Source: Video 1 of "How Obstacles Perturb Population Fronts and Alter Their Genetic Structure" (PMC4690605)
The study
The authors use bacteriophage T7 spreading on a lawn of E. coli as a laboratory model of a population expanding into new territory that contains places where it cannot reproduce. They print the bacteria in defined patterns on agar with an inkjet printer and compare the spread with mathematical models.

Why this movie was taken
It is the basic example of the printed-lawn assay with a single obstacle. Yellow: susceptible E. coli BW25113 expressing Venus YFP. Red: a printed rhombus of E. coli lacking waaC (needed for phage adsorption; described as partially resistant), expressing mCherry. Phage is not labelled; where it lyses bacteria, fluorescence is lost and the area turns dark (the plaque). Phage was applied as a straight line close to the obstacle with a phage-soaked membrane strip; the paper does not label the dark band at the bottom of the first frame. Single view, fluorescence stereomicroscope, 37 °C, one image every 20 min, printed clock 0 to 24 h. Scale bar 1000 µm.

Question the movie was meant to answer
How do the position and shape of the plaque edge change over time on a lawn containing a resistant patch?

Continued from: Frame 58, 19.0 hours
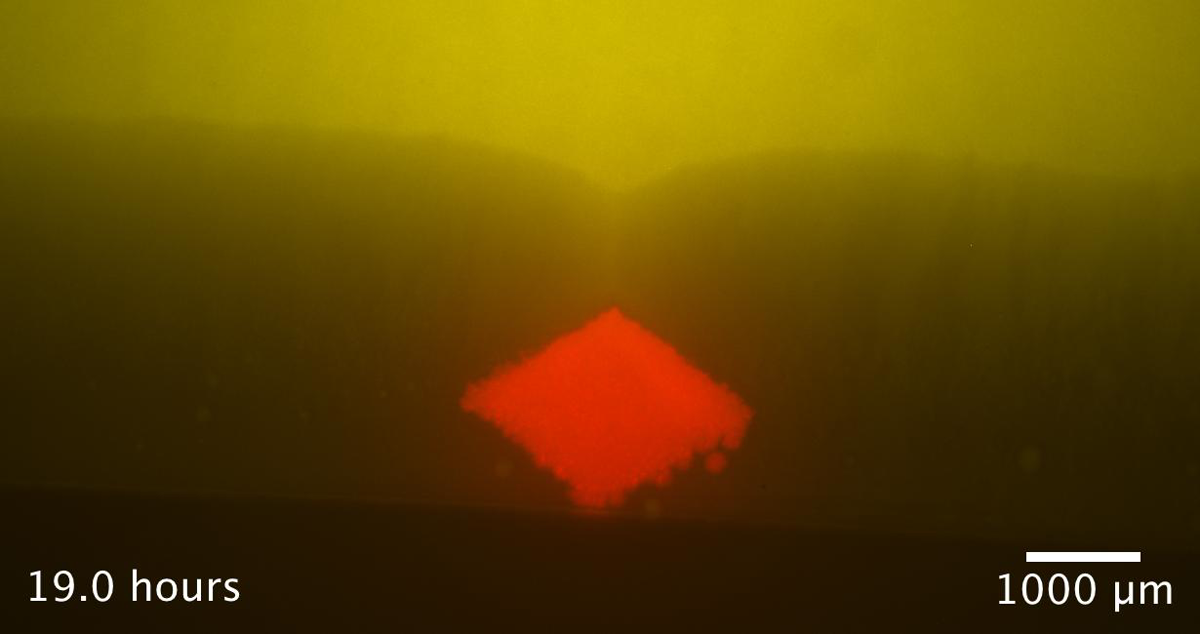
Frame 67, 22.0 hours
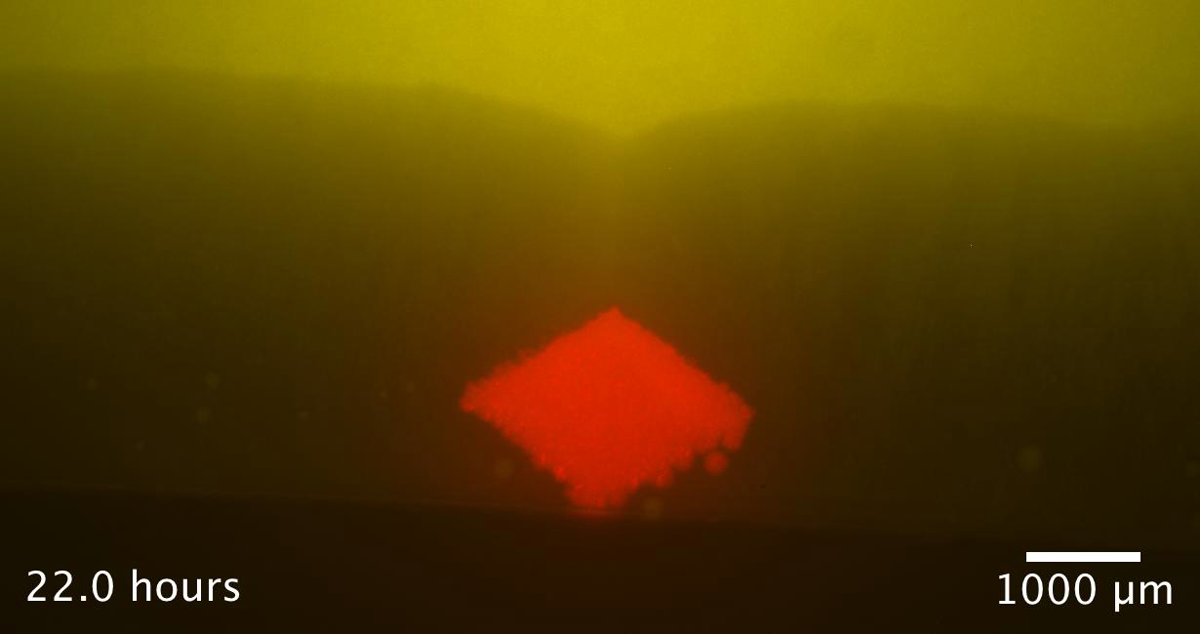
T7 carries its merged front into open lawn while geometry gradually smooths out the dent left by the patch. The kink gains about 0.5 mm in three hours, near 165 µm per hour, and the front elsewhere about 0.43 mm, near 145. Both now lie about 2.65 mm from the patch's side corners, so equal path length still accounts for the shape. As the two curved fronts flatten, their junction gains less on them, so the dent, now roughly 0.3–0.4 mm deep, should fade ever more slowly. The overall speed is close to that of the previous interval, so ageing hosts still support amplification.

The Venus seam persists mainly behind the kink and fades toward the patch, consistent with more recent lysis there. The waaC patch shows no visible lysis; its side corners gain about 0.02 mm or less and its mCherry island enlarges slightly, so mutant regrowth is now very slow. In long-cleared lawn, the Venus-bearing spots have grown brighter and some broader without moving, the largest to about 0.18 mm. Growth in size argues against debris and supports microcolonies of the original host; whether these are genetically resistant to T7 is not shown.

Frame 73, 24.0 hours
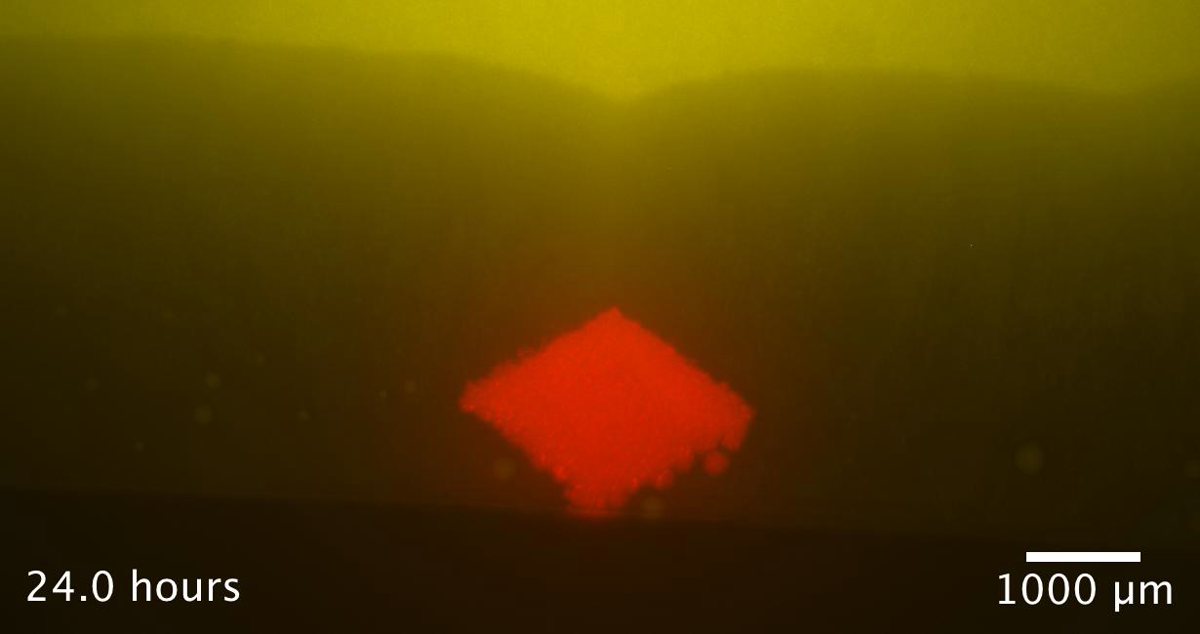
T7 is still advancing at 24 hours, infecting fresh hosts in open lawn, and the patch's imprint on its front is fading only slowly. Over two hours the front away from the dent gains about 0.29 mm, near 145 µm per hour as before, and the kink about 0.3 mm, near 155–160. That small difference leaves the dent roughly 0.3–0.35 mm deep, barely shallower within the edge's blur. Kink and front straight ahead both lie about 2.9–3.0 mm from the patch's side corners, so path length around the patch still explains the shape without any change in phage amplification.

Venus fades gradually behind the edge, to about half its former level 1 mm back, much as it did hours earlier. Some hosts may lyse late or released Venus may linger, though light scattered from the intact lawn could also contribute. The waaC patch neither regrows measurably nor visibly lyses. The Venus-bearing spots stay in place and continue to brighten, and the largest is now almost 0.2 mm across, so they are most likely surviving or T7-resistant host microcolonies rather than debris.

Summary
T7 spreads by infecting susceptible E. coli, lysing them and releasing virions that diffuse to fresh hosts. Loss of Venus marks the lysis. Venus began to fall within about 0.1–0.2 mm of the inoculation line during the first hour, and a cleared zone was recognisable by about 1.3 hours. The front advanced at about 200 µm per hour at 2–4 hours and slowed gradually, to near 180 at 7–10 hours and 145–150 after 19, probably as hosts aged and nutrients fell. The waaC mutants, to which T7 adsorbs poorly, kept their mCherry throughout, so T7 never visibly cleared the patch. The front passed its widest corners at about 5.3–5.7 hours, lagged behind it by 9–10 hours, and spread inward from both side corners. The two arms met at the far corner at about 14.5 hours, 4–5 hours after the same level lysed in open lawn. The merged front carried a kink that caught up but remained at 24 hours. Mutants beside cleared lawn also grew outward by about 0.13–0.2 mm, mostly between about 5 and 16 hours.

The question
The plaque edge starts nearly straight (4.0 hours), is interrupted by the patch, curves back behind it (10.0), then closes into a kinked front whose dent shallows from about 0.6 mm at 16 hours to 0.3–0.35 mm at 24. Kink and front straight ahead stay almost equally far from the side corners, within about 0.1 mm, so the extra path around the patch explains most of the delay; a small loss of phage into the patch is not excluded. The movie answers clearly for position and shape, but only partly for cause: phage is unlabelled, one patch is shown, and full healing is not reached. A second shallow dent near the edge of the view at 24.0 hours, far from the patch, shows that other irregularities also arise.

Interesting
1. The waaC patch spread where neighbours lysed early, and a detached mCherry island grew from a faint speck at 4–5 hours to almost 0.2 mm across at 24. The far corner, cleared at about 14.5 hours, did not grow. Mutants may exploit freed space only while nutrients last. Growth is clear, cause moderately likely. Test: vary nutrients or delay phage, and count mCherry cells at the margin.

2. Venus does not vanish at the front but fades behind it, to about 60% at 0.5 mm and just under half at 1 mm, with nearly the same profile from 10 to 24 hours. At a fixed place this takes hours, longer than one infection cycle in growing hosts. Some hosts may lyse late, or released Venus may linger. Low to moderate confidence, since light scattered from intact lawn could produce part of it. Test: count viable cells at set distances behind the front, and image a sharp-edged lawn without phage.

3. Venus-bearing spots in cleared lawn, the first faintly visible by about 10 hours and most by 16–20, brighten without moving; the largest widens from about 0.1 to 0.2 mm. Growth in size favours living microcolonies over debris. Their survival would let hosts recolonise the plaque. In liquid culture E. coli selected with T7 gained mutations in lipopolysaccharide genes, including waaC [PMC10044975]. Microcolonies are likely; genetic resistance is untested here. Test: pick and restreak them, challenge with T7, and sequence lipopolysaccharide genes.

